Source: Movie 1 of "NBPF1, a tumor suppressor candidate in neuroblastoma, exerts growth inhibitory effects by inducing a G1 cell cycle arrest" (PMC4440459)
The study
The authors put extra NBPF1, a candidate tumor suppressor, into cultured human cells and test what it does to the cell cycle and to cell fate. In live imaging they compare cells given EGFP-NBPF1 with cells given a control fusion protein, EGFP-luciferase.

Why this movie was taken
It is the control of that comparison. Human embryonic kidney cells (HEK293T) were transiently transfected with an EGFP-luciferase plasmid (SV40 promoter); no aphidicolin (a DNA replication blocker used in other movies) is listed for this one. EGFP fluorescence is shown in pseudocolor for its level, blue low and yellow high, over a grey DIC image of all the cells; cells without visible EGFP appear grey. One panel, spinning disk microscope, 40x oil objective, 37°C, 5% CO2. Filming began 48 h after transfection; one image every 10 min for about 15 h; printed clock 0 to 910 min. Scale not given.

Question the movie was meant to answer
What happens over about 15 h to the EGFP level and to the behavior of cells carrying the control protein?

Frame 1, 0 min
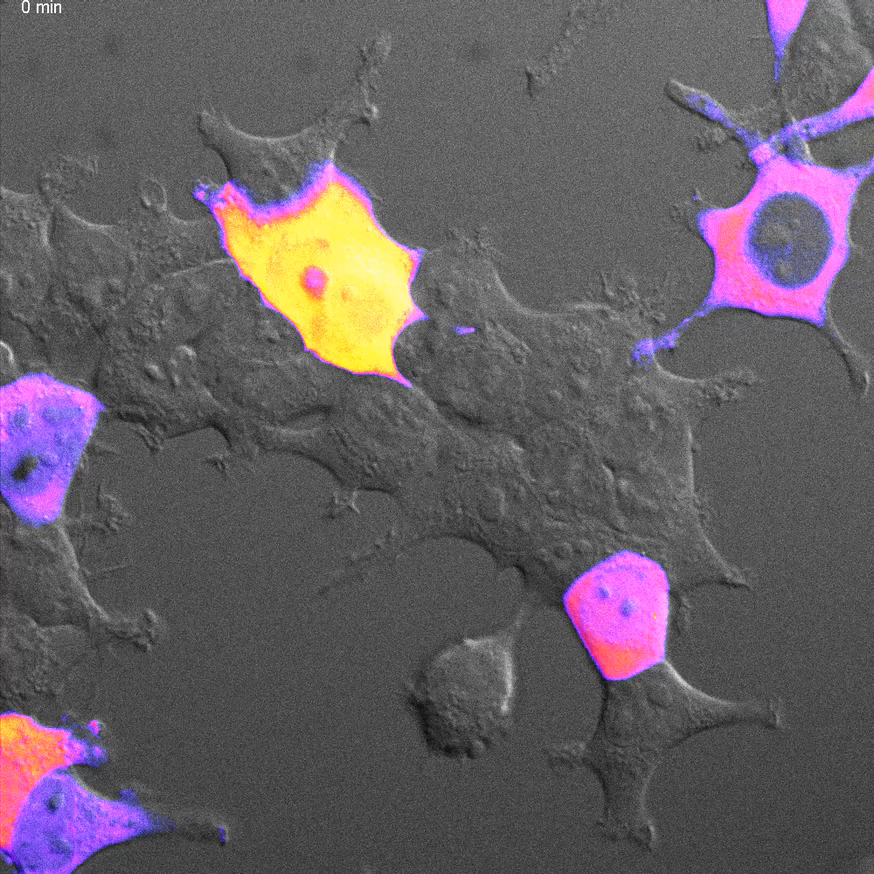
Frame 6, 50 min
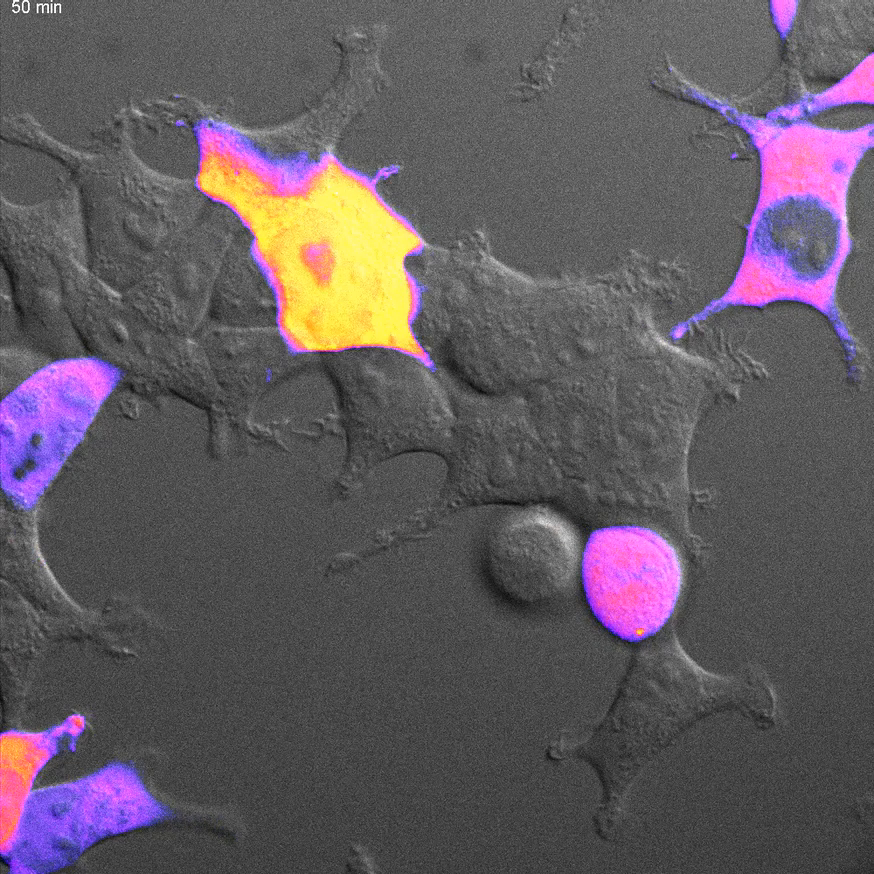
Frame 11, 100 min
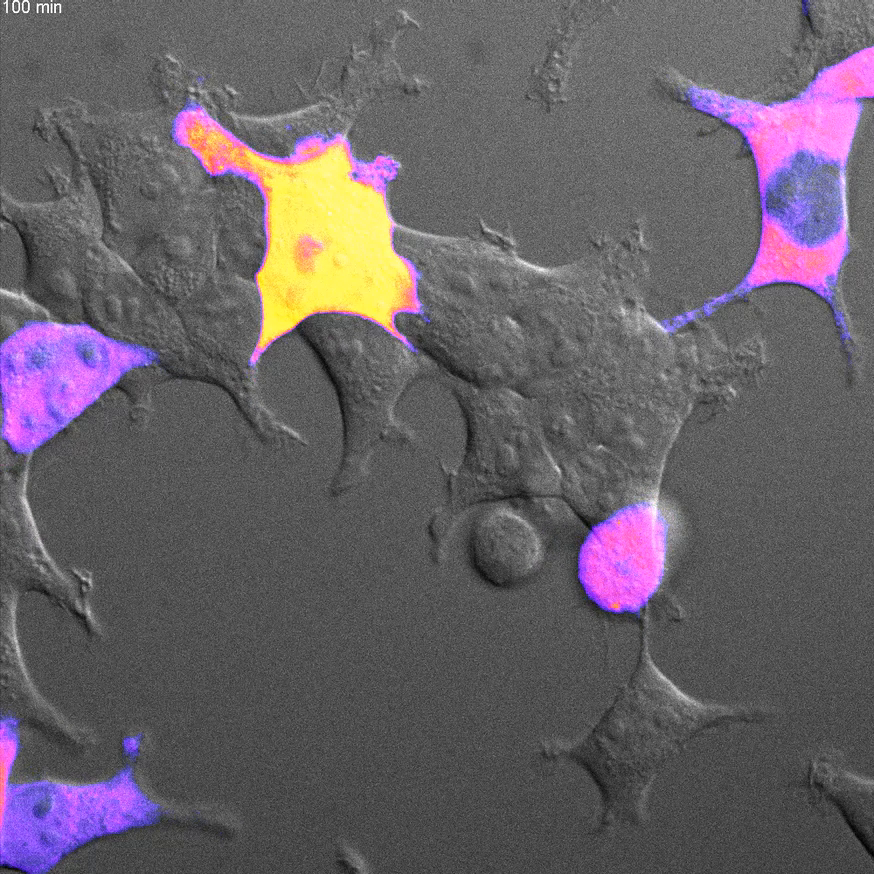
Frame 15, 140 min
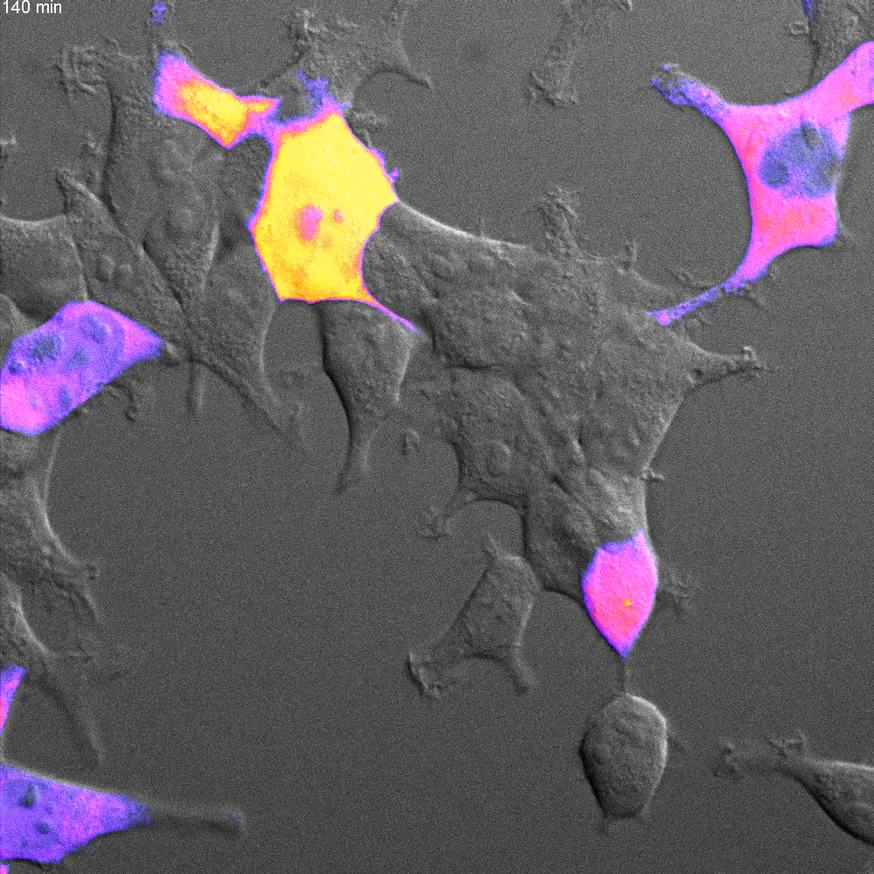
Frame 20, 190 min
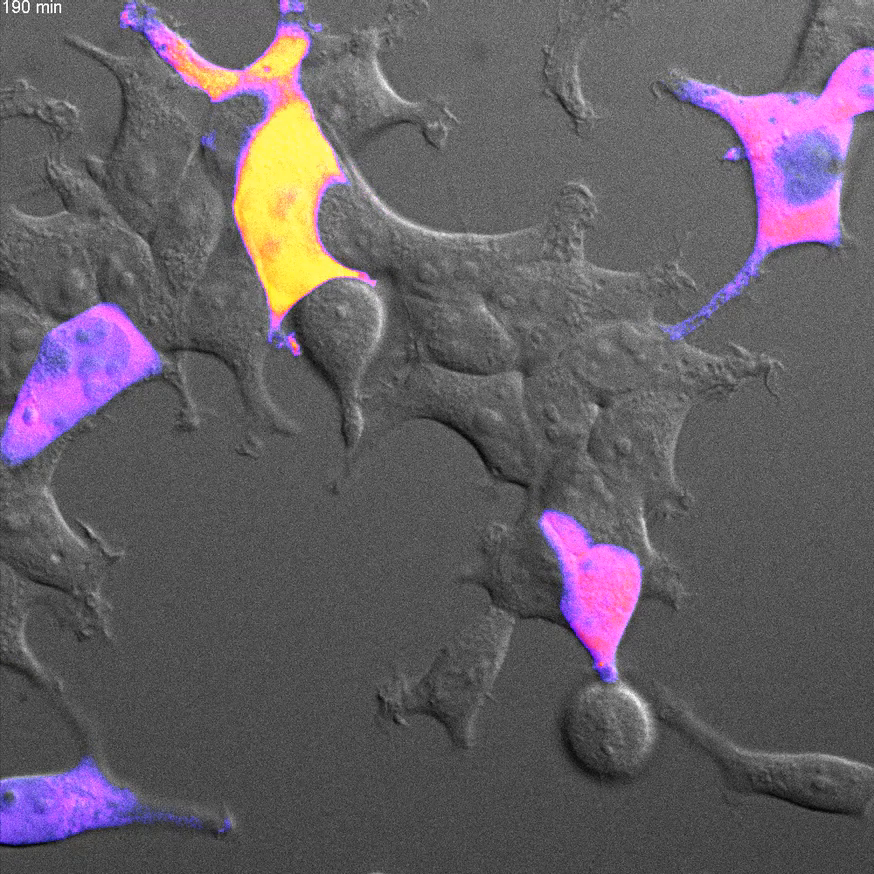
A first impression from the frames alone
EGFP-luciferase gradually fills a nucleus that began almost empty, without mitosis. Frames: the nucleus is sharply dark at 0 min and stays outlined throughout, yet its interior approaches the cytoplasmic signal over hours while the cytoplasm stays steady. Transient streaks and an indentation appear at 70-140 min. Established: a fusion of roughly 90 kDa crosses nuclear pores slowly, and mitosis mixes the compartments. Inference: slow pore leakage, entry of a cleavage fragment carrying EGFP, a small envelope rupture, or out-of-focus cytoplasm as the cell becomes more domed. If real, the nucleus-to-cytoplasm ratio would act as a crude clock of time since the last mitosis.

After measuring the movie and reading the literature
One dark cell nucleus slowly fills with protein
In one control cell, a glowing fusion protein that was almost absent from the nucleus rose there over 15 hours to roughly half the level outside, without a visible division; slow leakage through nuclear pores is the likely, unproven and unsurprising cause.

What is not tested comes first. There is no z-stack, envelope marker, bleaching or readable free-EGFP blot, so the route into the nucleus is inferred. The rise is in 1 of 2 cells measured in this movie; the other, at the left edge, stays at 0.59-0.58 for 190 min.

Luciferase fused to EGFP has no intended nuclear address, and at roughly 90 kDa (established) it is above the size that pores pass freely. At 0 min the star-shaped carrier's nucleus is nearly black in bright cytoplasm. I turned the colours back into levels by fitting grey DIC plus the ImageJ Fire table. The nucleus goes from 0.2 to about 6 and the cytoplasm from 11.4 to 9.8; the ratio goes from 0.02 to about 0.19 at 230 min, 0.39 at 440 and about 0.6 at the end. No division was seen. So the observation stands, with the correction that the nucleus stops near 60%, approximately, because the colours clip.

The main rival is cytoplasm seen above or below the nucleus. It has real support. The darkest spots within the nucleus rise too, from 0.1-0.5 to mostly 2.8-5.9 after 470 min, and the body radius shrinks from 79 to about 56 px, some of it early. In Movie 4 a focus or brightness change alone took one cell from 0.90 to below 0.5. Against it, one late frame is decisive for that moment: at 800 min a nucleolus reads 0.6 inside nucleoplasm at 5.1. Haze would have lit both. The ratio there is 0.47, so a substantial part of the gain is real, and haze probably adds the rest and the jitter. Display drift is unlikely: both other carriers measured dim meanwhile.

One rupture fits poorly, because the climb resumes after an early quicker rise at 50-70 min. A slowly made EGFP fragment remains possible, since the blot is overloaded. Slow leakage is the simplest account (about 55%).

No other movie repeats it cleanly. A Movie 4 cell rises from 0.45 to 0.82 while shrinking. EGFP-NBPF1 nuclei in Movie 3 stay at or below about 0.13, as size exclusion predicts, though that protein differs otherwise.

The paper prints this cell in Fig. 2A but says only that expression is constant; Fig. 8A shows EGFP-luciferase nuclei differing between cells. That large proteins cross pores given time is known. What remains is one new trace; the mitotic clock is an untested idea.

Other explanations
1. Haze from cytoplasm above/below as the cell contracts and thickens, or focus change, as MAIN cause (about 17%; a contributor almost surely). For: darkest nuclear spots also rise, the body contracts, and focus/brightness moved a Movie 4 cell's N/C from 0.90 to 0.39-0.47 in 20-40 min. Against: near-black nucleolus at 800 min with nucleoplasm 5.1.
2. Smaller EGFP-bearing fragment entering (about 15%). For: the HEK293T EGFP-luciferase band in Fig. 5 is overloaded and smeared; free EGFP cannot be excluded. Against: established knowledge, free EGFP equilibrates within minutes, so it would have to be made slowly or be large.
3. Small or transient envelope rupture (about 8%). For: indentation at 10-30 min, bright streaks and a quicker rise at 60-80 min. Against: that gives only N/C about 0.2, followed by a plateau and a further climb; single-step model fits worse.
4. Concentration by nuclear shrinkage, display scaling, other (about 5%). Shrinkage gives about 2-fold at most; display drift is contradicted by dimming neighbours.

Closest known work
Nearest, opened: PMC9437005. It states there is no sharp size threshold and that proteins as large as 200 kDa can cross pores unassisted given enough time. Same: slow size-dependent leak. Differs: simulation.
Opened: PMC11020410: HeLa nuclei fill with 10-40 kDa dextran over minutes to a steady state below the outside level; 70 kDa dextran stays out, which counts mildly against leakage of a 90 kDa protein, though over far shorter times. Differs: permeabilised cells, dextran.
Abstracts only: PMC13488040, PMC12867411 (passive transport); PMC8657813, PMC7529418 (rupture). PMC5057280 not in the collection.
Left as new: one 15 h single-cell trace of EGFP-luciferase in a living HEK293T cell.

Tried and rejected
Automatic segmentation (failed around frames 9-31; its cell areas may also include the touching neighbour, so they are no longer used). Constant-area argument: withdrawn after measuring body radius. Single-step model: worse than gradual. Movie 4 as clean replication: focus/brightness change and shrinkage. Left-edge cell as replication: flat over 190 min. Exponential time constant: unconstrained. One Movie 3 ROI (frame 67) missed the cytoplasm and is excluded.

